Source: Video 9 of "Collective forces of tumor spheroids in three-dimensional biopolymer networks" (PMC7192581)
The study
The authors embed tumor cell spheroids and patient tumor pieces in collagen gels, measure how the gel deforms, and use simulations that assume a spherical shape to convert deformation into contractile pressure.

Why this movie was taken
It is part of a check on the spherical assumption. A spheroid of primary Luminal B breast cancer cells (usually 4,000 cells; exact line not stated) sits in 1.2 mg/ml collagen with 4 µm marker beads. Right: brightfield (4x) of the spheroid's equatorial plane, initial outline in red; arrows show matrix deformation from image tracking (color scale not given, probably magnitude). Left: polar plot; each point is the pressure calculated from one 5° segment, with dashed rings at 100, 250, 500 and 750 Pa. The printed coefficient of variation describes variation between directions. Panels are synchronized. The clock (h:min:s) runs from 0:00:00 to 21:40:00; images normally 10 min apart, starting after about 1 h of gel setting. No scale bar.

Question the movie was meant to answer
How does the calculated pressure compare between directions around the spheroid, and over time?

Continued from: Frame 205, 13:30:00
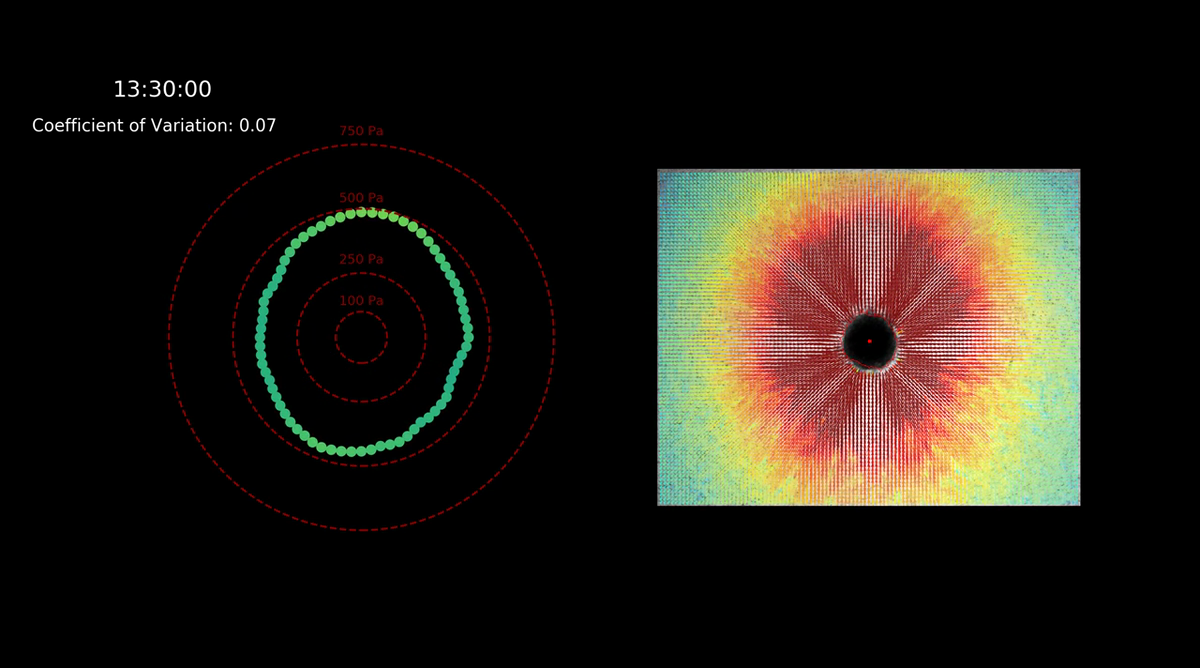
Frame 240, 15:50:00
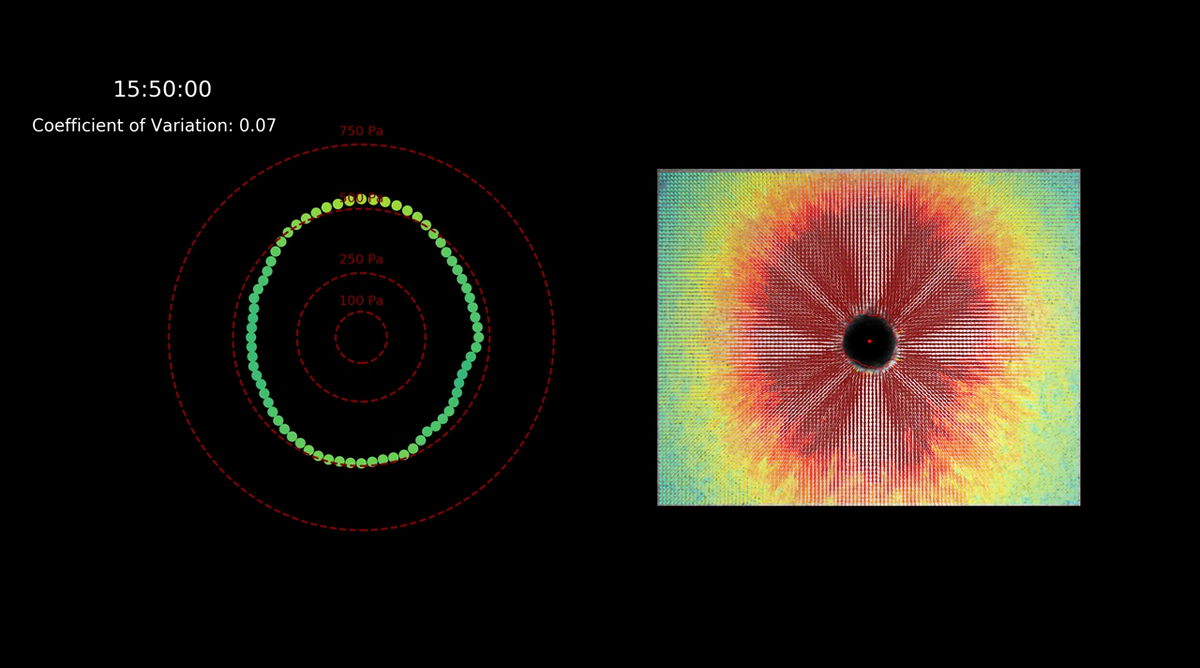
The spheroid is loading the collagen again, so the flat stretch after 13:00 was not a ceiling. Calculated pressure rises from about 385–490 to roughly 420–540 Pa, around 15–18 Pa per hour. The strongest side passes 500 Pa at about 14:00, and the strongly displaced collagen zone widens. One shared dip interrupts the rise: about 15 Pa lost between 15:10 and 15:30 and fully regained by 15:40, again more like focus or tracking than cells relaxing together. Averaged from 12:10, the gain is about 15 Pa per hour, a little below the preceding rate, so loading is slowing gently rather than stopping.

Surface cells are probably still reinforcing adhesions and drawing in fibre. Alternatively, steady pulling could make collagen creep or rearrange its crosslinks; a conversion that treats the gel as elastic would then read the extra deformation as extra force.

Every direction gains roughly a tenth, keeping the elongated ring and variation at 0.07, as a fixed unevenness would. The cell mass shows no resolvable shrinkage or invasion.

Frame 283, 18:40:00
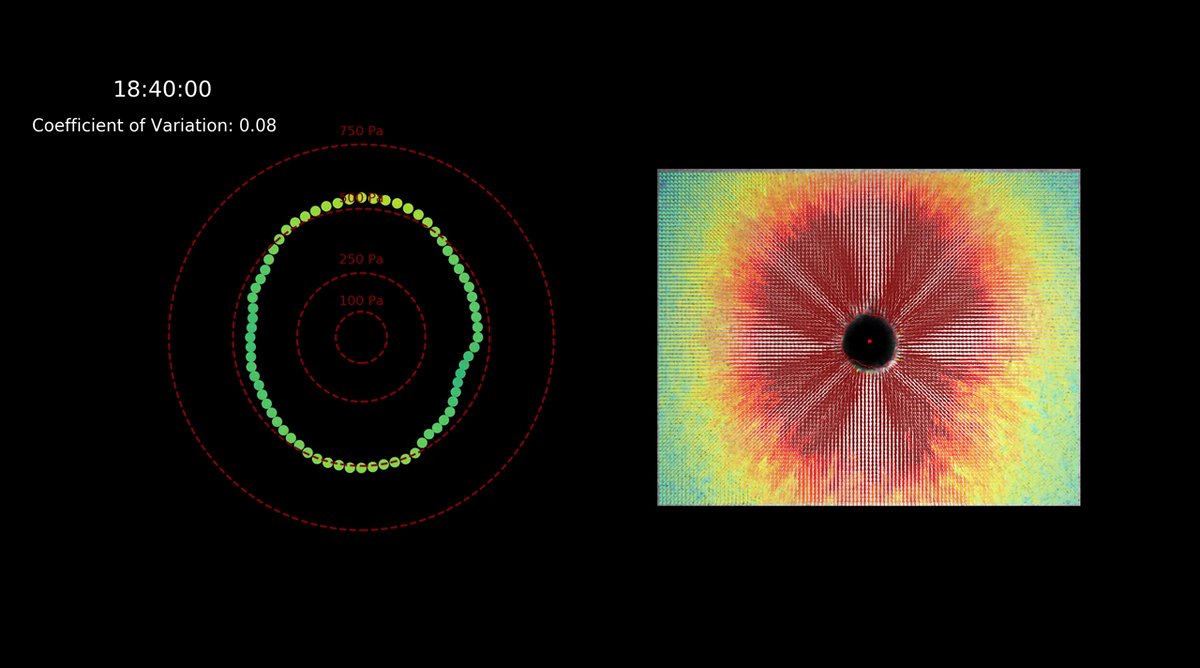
The spheroid is still adding load, but slowly and with shared interruptions. Calculated pressure climbs to a high at 18:10–18:20, with the strongest side near 570 Pa, a mean gain of about 30 Pa since 15:50 or 12 Pa per hour, slower than the preceding 15–18. Around 17:40 it drops by about 15 Pa in every direction and recovers within ten minutes. A similar fall after 18:20 ends the interval at about 410–545 Pa, which leaves little net gain. Such synchronous swings look more like focus or tracking than coordinated relaxation, so the last value probably understates the load.

The slowing up to the high is a firmer sign than the final dip. Surface cells' actomyosin may be working closer to its limit against the stretched collagen, or fewer fibres remain to be drawn in. Creep read as force could still account for part of the slow rise.

The dented sector ends slightly lower while the strong axis holds or gains, taking variation from 0.07 to 0.08, too little to show local detachment. The cell mass remains compact, with no resolvable invasion.

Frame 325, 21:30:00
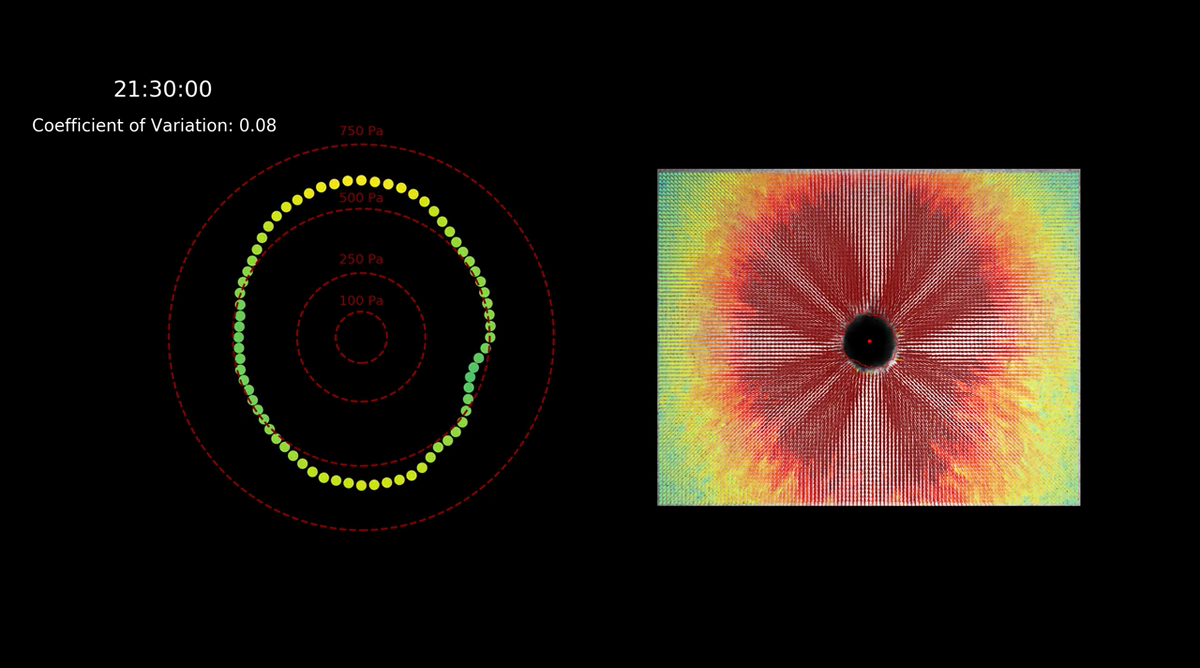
The spheroid goes on adding load slowly. Calculated pressure rises from about 410–545 Pa at the 18:40 dip to roughly 450–615 Pa, with a high near 21:10 at which the strongest side passes 620 Pa. Shared falls of about 15–25 Pa at 20:00–20:20 and 21:20 are each wholly or largely regained within ten minutes. Measured between the 18:20 and 21:10 highs, the average gains about 15 Pa per hour; since 15:50 it averages nearer 11. The cells have slowed without reaching a ceiling, probably by still reinforcing adhesions and drawing in fibre, although creep read as force is possible.

The strong axis gains about 65–70 Pa, the flanks about 45 and the dented sector 40–45, perhaps through fewer anchored fibres or weaker cells there. Strongly displaced gel now nears the field edge along the strong axis, so truncation could exaggerate this late widening, though not create an axis seen since the first two hours. Variation nevertheless stays at 0.08: directions differ by up to a third but rise together, broadly supporting the spherical approximation. The cell mass remains compact; arrows over its rim would hide thin strands.

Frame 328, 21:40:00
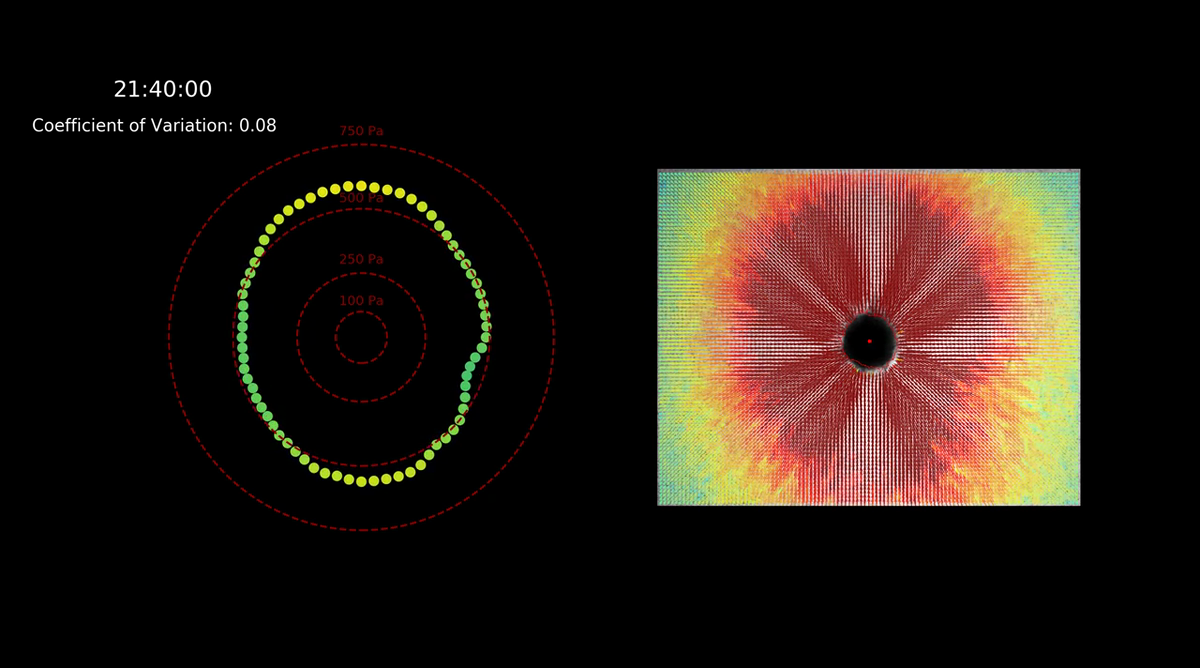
The spheroid's load on the collagen appears to slip slightly in this last step. Calculated pressure falls by about 10–20 Pa around the whole rim, from roughly 450–615 to 435–590 Pa, and the strongly displaced gel zone draws in a little. This is no larger than the earlier shared dips, so a focus or tracking shift remains likelier than cells relaxing together, but the movie ends before any recovery could test that. Compared with the dip at 18:40, the strongest side is still about 50 Pa higher, so the slow late rise survives.

Variation stays at 0.08, with the strong axis and dent preserved. The unevenness is therefore stable, whether it lies in the cells, the collagen or the conversion. Over nearly 22 hours the surface cells have pulled broadly together, probably through actomyosin acting on shared fibres. The cell mass has not shrunk: its outline is slightly larger and rounder than at the start. Invasion cannot be judged, because dense arrows cover the rim where strands would emerge. Direction adds only a modest error to a spherical estimate here.

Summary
Surface cells of a breast cancer spheroid, probably gripping collagen through integrins and pulling with actomyosin, draw the surrounding fibre network inward. Connected fibres carry this load many cell diameters outward, where marker beads report it. At 0:00 there is almost no measured load, partly because deformation is counted from then. Pressure then rises steadily at about 50 Pa per hour, averaging 100 Pa around 1:40 and 140–180 Pa by 3:10. The climb slows to nearly 30 Pa per hour by 5:50 and just under 20 by 12:10, when pressure is 370–470 Pa. After 15:50 (420–540 Pa) it averages about 11 Pa per hour, broken by brief whole-rim dips that mostly reverse within ten minutes, and ends on one at 435–590 Pa at 21:40. No lasting plateau is reached. This pace probably reflects adhesion reinforcement and fibre recruitment against a stretched network. Collagen creep could contribute: in other work breast cancer cells remodel collagen irreversibly (PMC5635002). The cell mass does not shrink; it rounds up slightly, so contraction visibly reshapes the matrix more than the spheroid. Invasion cannot be judged under the arrows.

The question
The movie answers this clearly for this spheroid, but only partly as a test of the spherical assumption. Calculated pressure is similar, not equal, between directions, and all directions rise together. Once the load is measurable, variation stays at 0.06–0.10, highest at 1:30; the 0.29 at 0:00 is probably noise around a tiny mean. The 3:10, 12:10 and 15:50 frames show a growing ring with variation of 0.07. At 21:40 it is 0.08, yet the strongest direction exceeds the weakest by about a third. The evidence comes from one nearly round spheroid in one plane, and segments share fibres. In a companion movie of the study, five Luminal B spheroids show similarly modest unevenness, but tumoroid rings look clearly more irregular, so this result should not be carried over to them.

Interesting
First, a nearly round spheroid has a strong axis early. Two opposite sides lead the flanks by about a fifth at 1:00–2:00, by only 6–7% near 4:10–4:30, and again by about 16% at 8:10 and a fifth at the end. Aligned collagen or uneven cell activity could cause it. Field-edge truncation is an unlikely main cause, since the axis appears while deformation is still local and other spheroids in the companion movie are strongest in different directions. I am confident of the pattern, not its cause. Fibre imaging before and during contraction, with a wider field and rotated samples, would separate these.

Second, one flank sector lags from about 2:10 and never catches up: it stays about 14% below the mean at 3:10, 10% at 12:10 and 15% at 21:40. Its cells may hold fewer anchored fibres or contract less, or the collagen may be locally different. Confidence is high for the lasting dent, low for its cause. Imaging active myosin and adhesions around the rim would test this.

Third, the load rises for nearly 22 hours while the cell mass keeps or slightly increases its size. Collagen may compact around the rim while the dense core resists compression. The absence of shrinkage is clear at this resolution; compaction is a guess. In another, unannotated Luminal B spheroid of this study, thin strands radiate from the rim by about 12 hours, so protrusions may be pulling here unseen. Confocal reflection could map collagen density and strands, and relaxing the cells with cytochalasin D would separate elastic load from permanent remodelling.

